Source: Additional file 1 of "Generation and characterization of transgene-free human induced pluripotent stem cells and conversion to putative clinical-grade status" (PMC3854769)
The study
The authors reprogram adult human skin fibroblasts into induced pluripotent stem cells (iPSCs) with a single loxP-flanked lentiviral cassette (OCT4, KLF4, SOX2, c-MYC), use Cre recombinase to remove the cassette, and test the resulting 'post-excised' line, including its ability to form different cell types.

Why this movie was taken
It belongs to the test of differentiation towards cardiac muscle cells. Post-excised iPSCs were probably grown as floating embryoid bodies in serum medium with ascorbic acid, then plated on gelatin on day 5; the paper also used a method without embryoid bodies and does not say explicitly which one was filmed. The movie is a single view of living cells, apparently by transmitted light; no fluorescent marker is mentioned, and the orange tint is not a reporter. Day of culture, magnification, frame interval and scale are not given. The file has 1143 frames but only about 381 distinct images, so many consecutive frames are repeats.

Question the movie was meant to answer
What do the living cells do over time after this differentiation treatment, and is there any activity, where and in what pattern?

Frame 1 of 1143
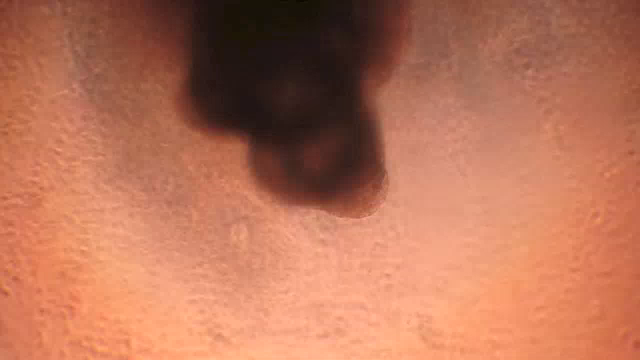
Human iPSCs, freed of their reprogramming cassette, have here built a thick, lobed aggregate, probably an embryoid body that settled on gelatin and grew. The mass is so many cell layers deep that it blocks most of the transmitted light, while the rounded lobe at its free end thins to a translucent rim. Around it lies a much thinner, granular carpet of cells, presumably outgrowth that migrated from the aggregate and spread on the substrate.

In other human iPSC cultures, such aggregates form mixed germ-layer derivatives, and some mesodermal cells become cardiomyocytes. Immature cardiomyocytes often fire spontaneously: membrane depolarisation opens L-type calcium channels, calcium released from the sarcoplasmic reticulum adds to the rise, and sarcomeres shorten until calcium is pumped away. Gap junctions spread the excitation, so a coupled patch can twitch as one and pull passive neighbours with it.

The movie tests whether the cells, without the transgenes, have produced such working tissue. Rhythmic, repeated shortening with recoil would support it; slow crawling or drift would not. At this moment the aggregate is intact and attached to, or resting on, the cell layer, but a single still cannot show contraction, and form alone does not identify cardiomyocytes.

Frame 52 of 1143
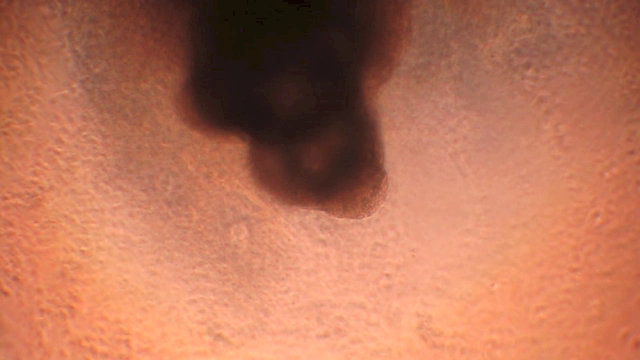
The aggregate twitches twice and recoils each time, the first sign that it contains contractile tissue. The free lobe and its neck jerk sideways at about frame 5, recover and rest, then jerk again at frames 37-39 while the translucent patch inside the lobe dims. Each pull develops within about four frames and is mostly undone within ten, and by frame 52 the lobe is back close to its resting shape. The surrounding cell carpet stays put, so neither stage movement nor jolting of the dish explains the shift.

A brief pull followed by quick elastic return fits a calcium-triggered sarcomere shortening far better than crawling or drift. The neck edge moves by about 5% of the lobe's width, yet the lobe keeps its width, so it is carried as a unit. The faint bright patch in the thick core dims and shifts toward the neck, as if tissue between core and neck draws together. The pull therefore probably comes from there, although light from deep tissue is an indirect guide. Two twitches 32-34 frames apart do not yet establish rhythm or cardiac identity.

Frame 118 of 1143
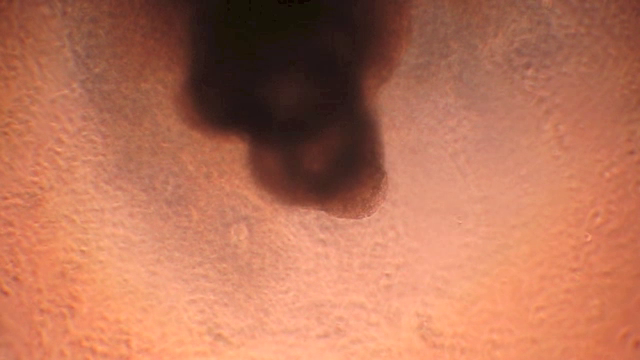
The aggregate contracts twice more, near frames 71 and 103, and each time recoils to nearly the same resting form. With the two earlier twitches this makes four pulls spaced 32-34 frames apart, so the motion now looks like a spontaneous rhythm driven by pacemaker cells rather than isolated jerks. Between pulls the tissue is quiet, as it is through frame 99.

At about frames 101-105 the free lobe and neck are pulled sideways and the translucent patch dims; the lobe then returns over about 107-118. Shortening takes two to four frames, but recovery runs on for more than ten, as expected if calcium is released quickly and pumped away more slowly. The faint bright patch in the thick core blurs and moves toward the neck with each pull, so the deformation reaches beyond the lobe. This strengthens the idea that contractile cells near the core drag the lobe, though light alone cannot locate the source. The surrounding carpet shows no matching movement; its cells are probably non-contractile, too weakly coupled or held by the substrate. No marker confirms cardiomyocytes.

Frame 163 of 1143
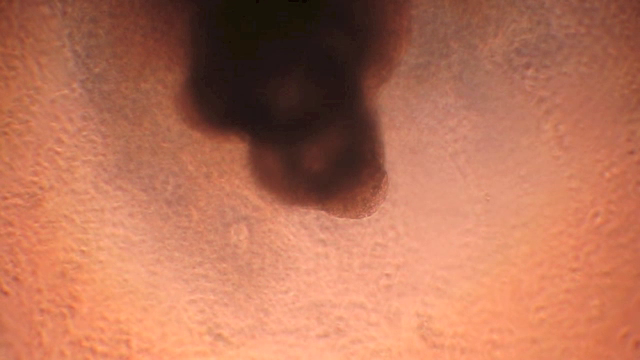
The aggregate fires one more full contraction, again about 32 frames after the last, so the pacemaker keeps its rhythm. By frame 133 the lobe and neck are already well on the way sideways; the pull peaks at 135, as large as the earlier ones, and the patches in lobe and core dim together. The lobe is half back by about 139 and nearly home by 143-149, and the tissue then stays quiet through frame 163.

The pale core patch again blurs and shifts toward the neck, and its brightness returns a few frames after the lobe does. The equal size of the pull suggests that much the same group of cells is recruited on every beat, as in a well-coupled patch where gap junctions make excitation all-or-none. The quiet stretch is the diastolic pause, when pacemaker cells would be drifting toward threshold; their voltage is not seen here. The carpet remains still.

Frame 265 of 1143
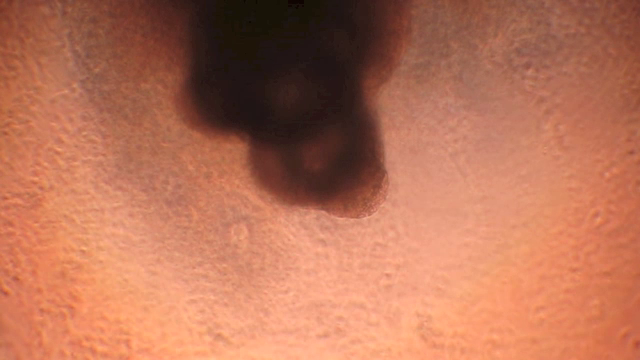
The aggregate contracts three times here, near frames 169, 201 and 235, each at the usual spacing of 32-34 frames and at full strength. The rhythm therefore runs without a skipped, weak or extra beat, which favours one dominant pacemaker group driving the whole contractile patch.

The third beat shows the sequence well. The tissue is at rest at frame 229. By 233-235 the lobe and its neck have been pulled sideways together, and the pale patches in lobe and core have dimmed. The pull is half released by about 238, mostly released by 243, and the tissue then rests through 263-265. Fast onset and slower release again fit rapid calcium release followed by slower reuptake, while elastic surrounding tissue restores the shape.

Lobe and core move within the same few frames, consistent with gap-junction coupling or passive dragging. The carpet stays still, and the resting form has not visibly changed since frame 163.

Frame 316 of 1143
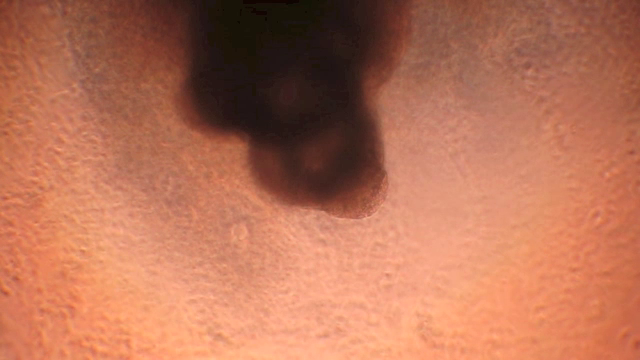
The aggregate fires two more full contractions, near frames 269 and 301, still about 33-34 frames apart. The first begins just after frame 265; its pull has recoiled and the tissue is still again from frame 280 to 298. By frames 301-303 the lobe and neck have been pulled sideways and the pale patches in lobe and core have dimmed. The lobe is nearly back by 307-309, and by 311-316 it is close to its resting form.

The core patch clears slightly later than the lobe, perhaps because tissue there relaxes more slowly or because thick tissue keeps blurring light until it has fully settled. Such even spacing suits one dominant pacemaker group whose slow depolarisation sets the pause. In human iPSC-derived pacemaker-type cardiomyocytes the slope of this diastolic depolarisation sets the rate, with the HCN-carried funny current contributing (PMC8245366); the movie does not show which currents act here. The similar size of the pulls suggests much the same tissue is recruited each time, while the carpet remains passive.

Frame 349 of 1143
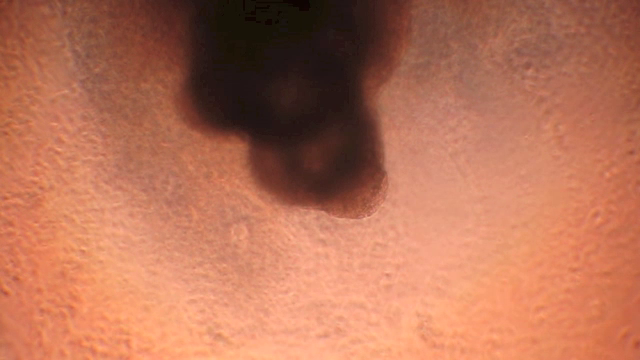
The aggregate fires its next beat on time, about 34-36 frames after the last, again at full strength. The tissue rests through frame 333. By 335-337 the lobe and neck are pulled sideways and the pale patches in lobe and core dim. By 343 the lobe has largely recoiled while the core patch is still diffuse, and by 349 the core has mostly cleared.

The core patch had shifted toward the neck during earlier pulls and does so here. Its position comes back about as quickly as the lobe, whereas its brightness lags by around three frames. Late clearing is therefore probably as much a matter of how thick, settling tissue passes light as of cells that stay shortened, and it does not show where excitation begins. The carpet remains still.

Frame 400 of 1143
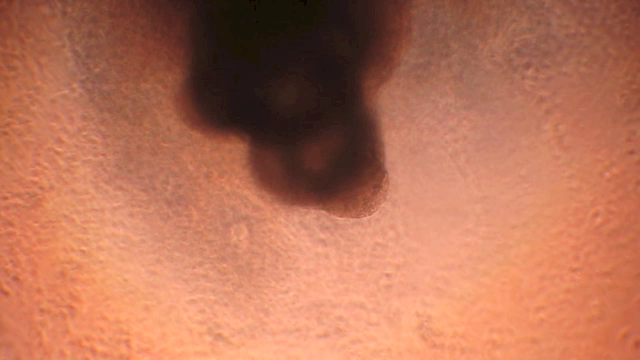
The aggregate contracts once more, some 32-34 frames after its last beat, and shows a complete cycle of rest, pull, recoil and rest. The tissue is at rest at frame 365. By 369 the lobe and neck are pulled sideways and the patches in lobe and core dim. By about 374 the lobe is half released while the core patch is still a broad blur, which clears gradually over 377-383.

Relaxation has a quick part, in which the lobe swings most of the way back, and a slow tail lasting another ten frames or more. In other human iPSC-derived cardiomyocyte sheets relaxation likewise has fast and slow phases, linked tentatively to calcium uptake by the SERCA pump and to extrusion by sodium-calcium exchange (PMC7511828). Here viscous settling of a thick lobe could give the same shape.

From about 385 to 400 the aggregate is at rest, when pacemaker cells would probably be drifting back toward threshold. The carpet remains still. Rhythmic beating supports functional cardiomyocytes, though without a marker it does not prove their identity.

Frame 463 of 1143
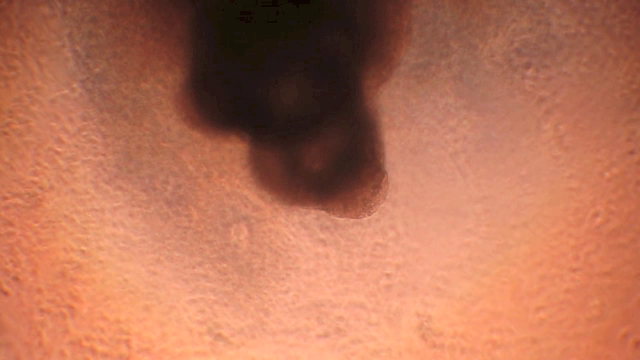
The aggregate completes two contractions and relaxations, near frames 405 and 439, about 34-36 frames apart, with no extra twitch between them. Both are as strong as earlier beats. The pause is slightly longer than the 32-33 frames of the first beats, a difference still near the timing limit for single cycles but present in several in a row. The pacemaker may be slowing a little.

In the second beat the tissue is at rest through frame 435. By 437-439 the lobe and neck are pulled sideways and the patches in lobe and core have dimmed within the same step. The lobe is still partly displaced at 441 and almost home by 445, whereas the core patch stays diffuse and regains most of its resting look around 449-459. Late core clearing is now a consistent feature, as expected if thick tissue settles viscously or its contractile cells clear calcium slowly. The carpet stays passive.

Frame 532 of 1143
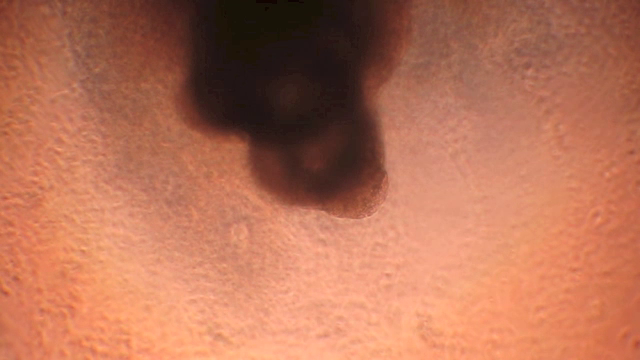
The aggregate beats twice more, near frames 473 and 507, still 34-35 frames apart and undiminished. The second beat is caught at its very start. The tissue is at rest through frame 503. At 505 the core patch has begun to blur and the edges of lobe and neck are already almost halfway through their sideways pull, though the lobe's own pale patch is still clear. By 507-509 the pull is complete and the lobe's patch has dimmed too.

Core and lobe therefore start together at this time resolution. That fits excitation spreading through gap junctions within a fraction of the contraction time, or core tissue pulling the lobe directly; no wave from one to the other can be made out. The lobe's patch probably dims a moment later because it depends on the lobe tilting or thickening in the light path.

The lobe is almost home by about 513-515, while the core clears over 515-527. The carpet stays passive.

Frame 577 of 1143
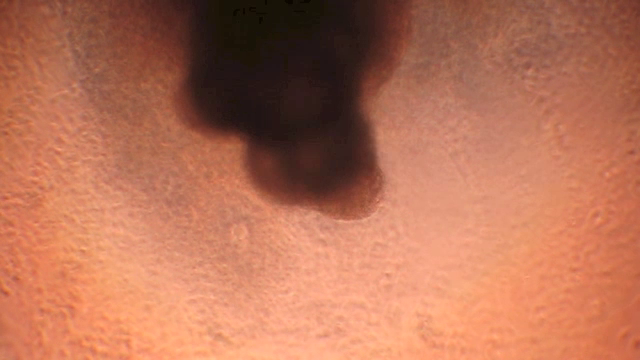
The aggregate fires twice here, near frames 543 and 577, at a spacing of about 34 frames. The tissue is at rest through about frame 539. By 541-543 the lobe and neck are pulled sideways and both pale patches dim; at 547 the core patch is a broad blur while the lobe is more than halfway back, and the core largely clears over 551-557. By 575-577 the lobe and neck are again pulled sideways and both patches have dimmed.

Every cycle so far has produced a beat, which supports one steady pacemaker whose channels recover and depolarise to threshold at a near-constant rate. In human iPSC-derived cardiomyocytes low inward-rectifier potassium current is thought to make this spontaneous drift easier (PMC11674228); the movie cannot show it here. The carpet remains still, and the pull is similar in size to earlier ones, so there is no sign of fatigue.

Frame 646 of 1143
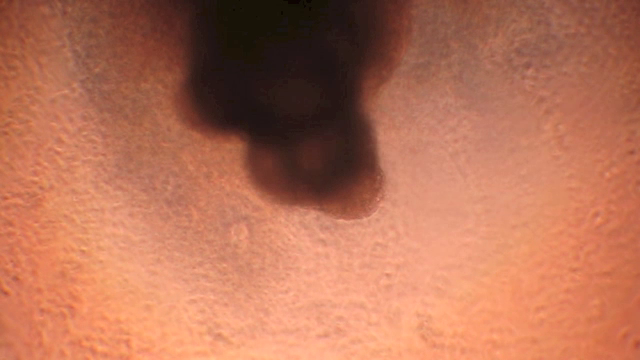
The aggregate relaxes from its beat at 577, contracts fully near frame 611 and contracts again at 646-647, so the pacemaker is now cycling about every 35 frames. At frames 609-610 the lobe is partway into its sideways pull with the core patch already blurring, and the pull is complete at 611. The lobe is nearly home by 617, the core clears over about 617-623, and the tissue stays quiet through 641-643, when pacemaker cells would be depolarising slowly toward threshold. By 646 the lobe and neck are pulled sideways again and both patches have blurred or dimmed.

Lobe and core change within the same step in both beats, fast enough for gap-junction spread or direct mechanical pull. The cycle is two to three frames longer than at the start of the movie while the pulls are just as large, so the pacemaker is slowing without any loss of contraction. The carpet stays passive, and no extra twitch breaks the rests.

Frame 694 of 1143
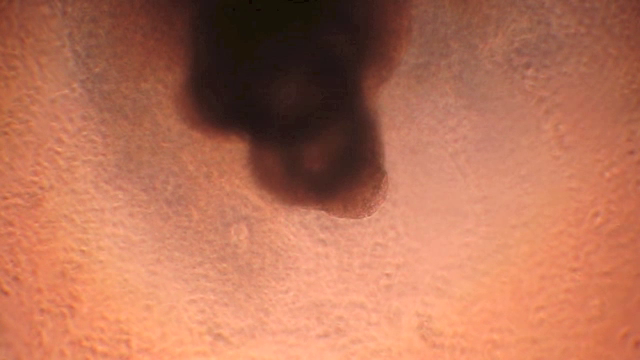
The aggregate relaxes from the beat at 646-647 and beats again 34-35 frames later, keeping its pacemaker cycle. The tissue has settled by about frame 663 and stays quiet through 677. By 681 the lobe and neck are pulled sideways and the patches in lobe and core have dimmed.

Shortening develops within about four frames, whereas release takes longer: the lobe is partly back at 685 and nearly home at 689-694, while the core patch remains faint and diffuse. That asymmetry fits abrupt calcium release followed by slower removal, probably by SERCA pumps and sodium-calcium exchange, with viscous settling of thick tissue also possible.

The core still looks at rest at 676 and changes with the lobe by 681. The pull is undiminished and the carpet stays passive.

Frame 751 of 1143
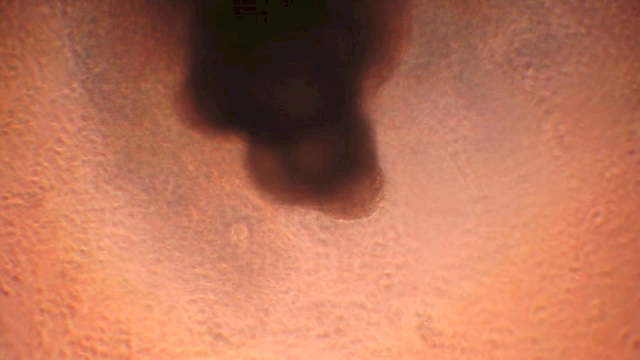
The aggregate completes one contraction-relaxation cycle, peaking near frame 717, and starts another at 751, keeping its spacing of 35-36 frames. Such regularity strengthens the case for one dominant pacemaker group. In other human iPSC-derived cardiomyocytes, HCN current (PMC8245366), spontaneous calcium release and weak inward-rectifier potassium current (PMC11674228) help the resting membrane drift to threshold; which of these acts here is unknown.

The lobe and neck are pulled sideways at 715-717 and still held at 719, with both patches dimmed, so shortening lasts a few frames before release. The lobe is almost home by about 724, while the core patch, still a broad blur, clears over 725-731. The tissue then rests through 749.

At 751 lobe and core change within the same step. The cycle is now about three frames longer than in the opening beats. The pull itself stays as large and about as brief as before, so the extra time lies mainly in the pause between beats, as a slower diastolic depolarisation would produce. The carpet stays passive.

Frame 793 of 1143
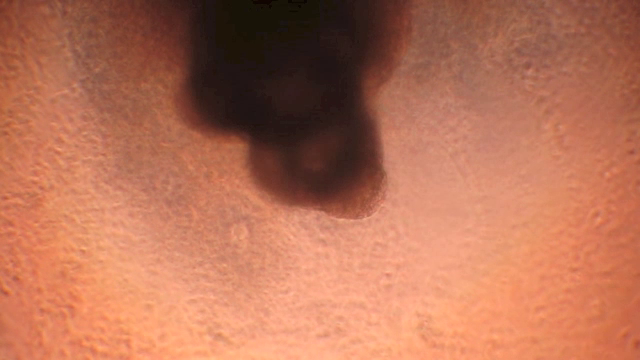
The aggregate relaxes from the beat at 751-753, rests, and fires again near frame 787, keeping its 35-36 frame rhythm. The lobe is almost home by 758-759 while the core patch remains a broad blur. The core sharpens over 761-772, once more recovering last, as slow calcium removal or viscous settling of thick tissue would produce.

The tissue stays quiet through 783, with no extra twitch, so the pacemaker cells are probably drifting toward threshold undisturbed. The lobe and neck begin to move at 785 and are fully pulled at 787-789 with both patches dimmed. By 793 the core is still diffuse and the lobe sits only slightly off its resting position, so the interval ends in late relaxation. This pull is as strong as the earlier ones. The carpet stays passive.

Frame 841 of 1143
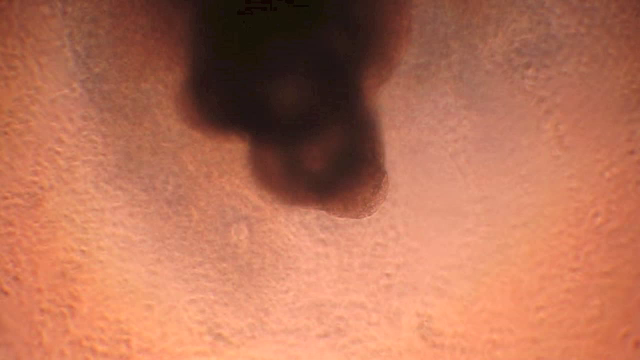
The aggregate finishes relaxing from the beat near 787, rests, and contracts again at 823, about 36 frames later. The core patch is sharp by 805 and the tissue stays still through 819, so no extra twitch breaks the pause. At 821-823 the lobe and neck are pulled sideways and both patches dim. The lobe is mostly home by 829, while the core clears only over 831-841.

Cycles lasted about 32-33 frames in the opening beats and now take about 36. The lengthening has been gradual, with no sudden step, so the pacemaker is slowing smoothly. Cooling of the dish is one possible cause: other human iPSC-derived cardiomyocytes beat more slowly as temperature falls (PMC10098744). Changes in pH or in pacemaker currents would fit as well. The carpet stays passive.

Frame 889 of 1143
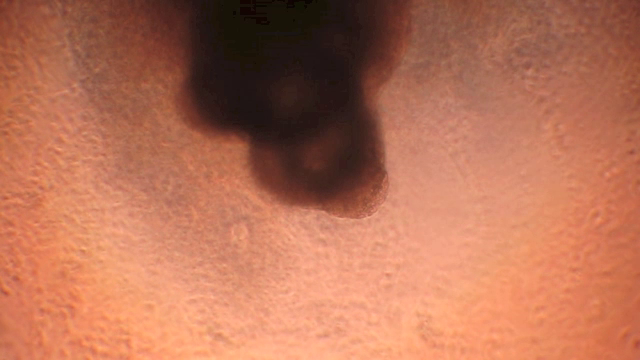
The aggregate completes another full beat, near frames 859-861, about 36 frames after the last. The tissue is at rest at frame 853-855. At 857 the core patch has begun to fade and the edges of lobe and neck are already more than a third of the way through their sideways pull, although the lobe's own pale patch is still clear; by 859-862 the pull is complete and the lobe's patch dims. Core and lobe thus set off together, as in earlier beats, and the later dimming inside the lobe probably reflects its tilt or thickening rather than later excitation.

The lobe is almost home by 865-867, while the core clears gradually over 867-877, again recovering last. The aggregate then rests through 889 with no extra twitch.

The spacing stays at about 36 frames, longer than at the start of the movie. The pull remains strong, and the carpet stays passive.

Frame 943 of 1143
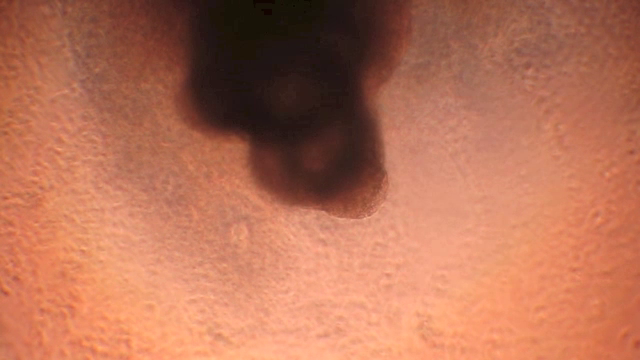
The aggregate beats twice, near frames 895 and 931, about 36 frames apart, so the slower rhythm holds and no beat is dropped. Between them the tissue is quiet from frame 907 to 927. At 929 the edges of lobe and neck are about halfway through their sideways pull and the core patch has lost a similar share of its contrast, while the lobe's own patch is still clear. By 931-934 the lobe and neck are fully drawn sideways and the lobe's patch dims.

Core and lobe again start together at this resolution, so the pacemaker cannot be placed in either. The pale core patch also shifts toward the neck as the neck edge moves inward toward the core. Tissue between them is probably doing much of the shortening and swinging the lobe, which hardly changes its own width.

The lobe is almost home by 939, while the core is only partly clear at 943, again recovering last. The carpet stays passive.

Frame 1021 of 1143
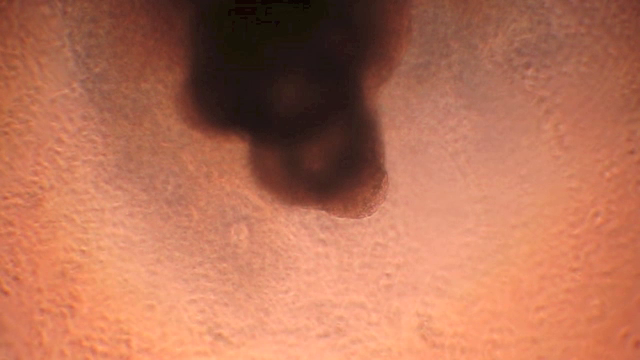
The aggregate fires two full contractions, near frames 967 and 1003, about 36 frames apart, and is at rest or in the last of its relaxation by 1021. The pacemaker is therefore still on time at its slower late rate. The tissue is quiet from frame 985 to 999. By 1003 the lobe and neck have been pulled sideways and the patches in lobe and core have dimmed.

Release is again slower than onset: the lobe is still partly displaced at 1007 and nearly home by 1012, while the core patch clears gradually through about 1015-1021. The pull remains as strong as at the start of the movie, so calcium stores probably refill fully between beats, and the longer pause has cost no visible force. The carpet stays passive.

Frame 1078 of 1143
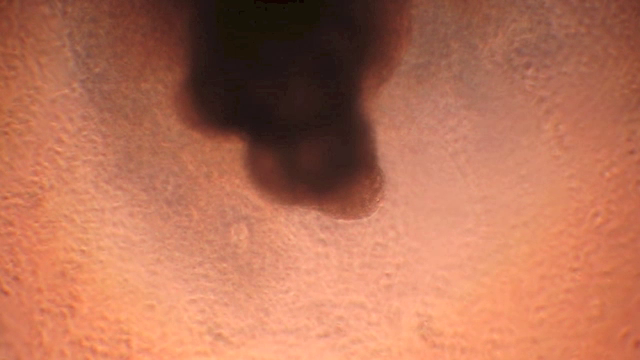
The aggregate completes one beat, peaking near frame 1041, and fires another at 1077-1078, so its pacemaker is still driving contractions late in the movie with no sign of failing. At frame 1042 the lobe and neck are pulled sideways and both patches are dim. The lobe is almost home at 1047-1049 while the core is still diffuse, and the core largely clears by 1051-1055, again recovering last. The tissue then rests through 1073, with no extra twitch. By 1078 the lobe is drawn sideways again and both patches have dimmed.

The pulls near 1003, 1041 and 1077 are 36-38 frames apart. The first of these gaps is the longest so far, by only one or two frames, so the slow lengthening of the cycle continues without real irregularity. Core and lobe move together at 1075.

The strong pull suggests that calcium handling and mechanical coupling still recover fully between beats. The carpet stays passive, so beating is confined to the aggregate in this view.

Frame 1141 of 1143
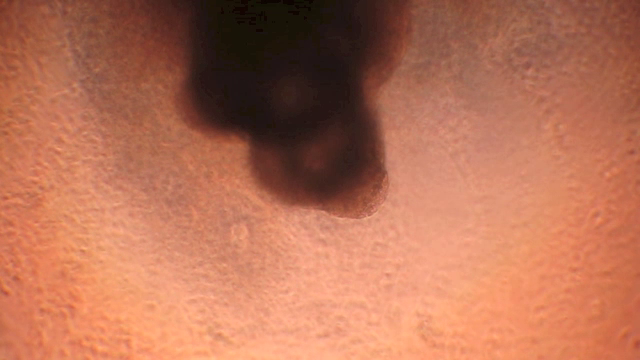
The aggregate fires one last recorded contraction and ends the movie at rest, probably with its pacemaker cells drifting toward a threshold they would reach just after recording stops. It is quiet at 1105-1109. By 1113-1114 the lobe and neck are pulled sideways and both patches have dimmed, 36 frames after the last beat. The lobe is almost home by 1119, while the core clears only over 1121-1132.

Cycles averaged about 32.5 frames in the opening beats and about 36.5 in the last ones, roughly 12% longer, through a gradual drift. The twitch itself has lengthened by only a few per cent and is just as large, so nearly all the added time lies in the pause. That points to slower diastolic depolarisation in the pacemaker cells, from cooling or another change in the bath, rather than to tiring muscle.

Repeated beating with full recoil and a passive carpet argues that the transgene-excised iPSCs made coupled, self-paced contractile tissue, very probably cardiomyocytes, though the movie offers no marker and cannot locate the pacemaker.

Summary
Human iPSCs freed of their reprogramming cassette have formed a thick aggregate that beats by itself above a thin, motionless cell carpet. Each beat draws the neck edge sideways by about 5% of the lobe's width, swings the lobe as a unit and dims the pale patches in lobe and core. The core patch also shifts toward the neck, so tissue between core and neck draws together while the lobe keeps its width. The pull develops in two to four frames. The lobe recoils most of the way within about 5-10 frames; the core patch clears about three frames later. In cardiomyocytes, depolarisation and calcium release shorten sarcomeres, calcium removal and tissue elasticity restore the shape, and slow diastolic depolarisation sets the pause. That machinery probably works here but is not visible.

The aggregate fires 33 twitches between about frames 5 and 1113, with no dropped, weak or extra beats. The cycle lengthens gradually from about 32.5 frames at the start to about 36.5 at the end, with a scatter of only about half a frame around that trend. The pull stays the same size to within a few per cent, and the resting form is closely restored each time.

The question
The movie answers clearly whether there is activity, where and in what pattern: the aggregate contracts rhythmically, with full recoil, while the carpet shows no matching movement. Frames 316 and 841 show tissue at or near rest and frame 577 a contraction; the unbroken series of beats shows regularity, and frame 1141 the restored form. A still background excludes stage movement.

It answers only partly whether cardiac differentiation succeeded. Self-paced beating makes cardiomyocytes very likely, but no marker, calcium or voltage signal confirms them. The movie cannot give the fraction of contractile cells, locate the pacemaker, or, lacking a frame interval, give beats per minute.

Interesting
1. The pacemaker slows, its cycle lengthening by roughly 12% without visible irregularity, and nearly all the added time lies in the pause: the twitch itself lengthens by only a few per cent. This could reflect cooling, which slows beating in other human iPSC-derived cardiomyocytes (PMC10098744), pH drift or changing pacemaker currents. I am fairly sure of the slowing, provided capture timing was uniform, but not of the cause. Recording at controlled temperature and CO2, then testing an HCN blocker such as ivabradine, would separate these.

2. Core and lobe start together in every beat, to within a fraction of a frame on average, so the movie gives no sign that contraction begins deep and spreads outward. The core patch's brightness recovers after the lobe, but its position returns with the lobe, so the delay may be optical as much as contractile. The drawing together of core and neck hints that the shortening tissue lies between them; this is a moderate guess, because a bright patch seen through thick tissue is not a fixed landmark. Fast calcium or voltage imaging, with light-sheet optics, would map excitation and relaxation.

3. The carpet stays passive beside strongly beating tissue. It may contain non-cardiac cells, lack coupling, or be mechanically anchored. The stillness is clear, with any beat-locked shift less than about 1% of the lobe's own; the reason is unknown. Staining for cardiac troponin T, connexin 43 and fibroblast markers, plus calcium imaging across the border, would distinguish these.

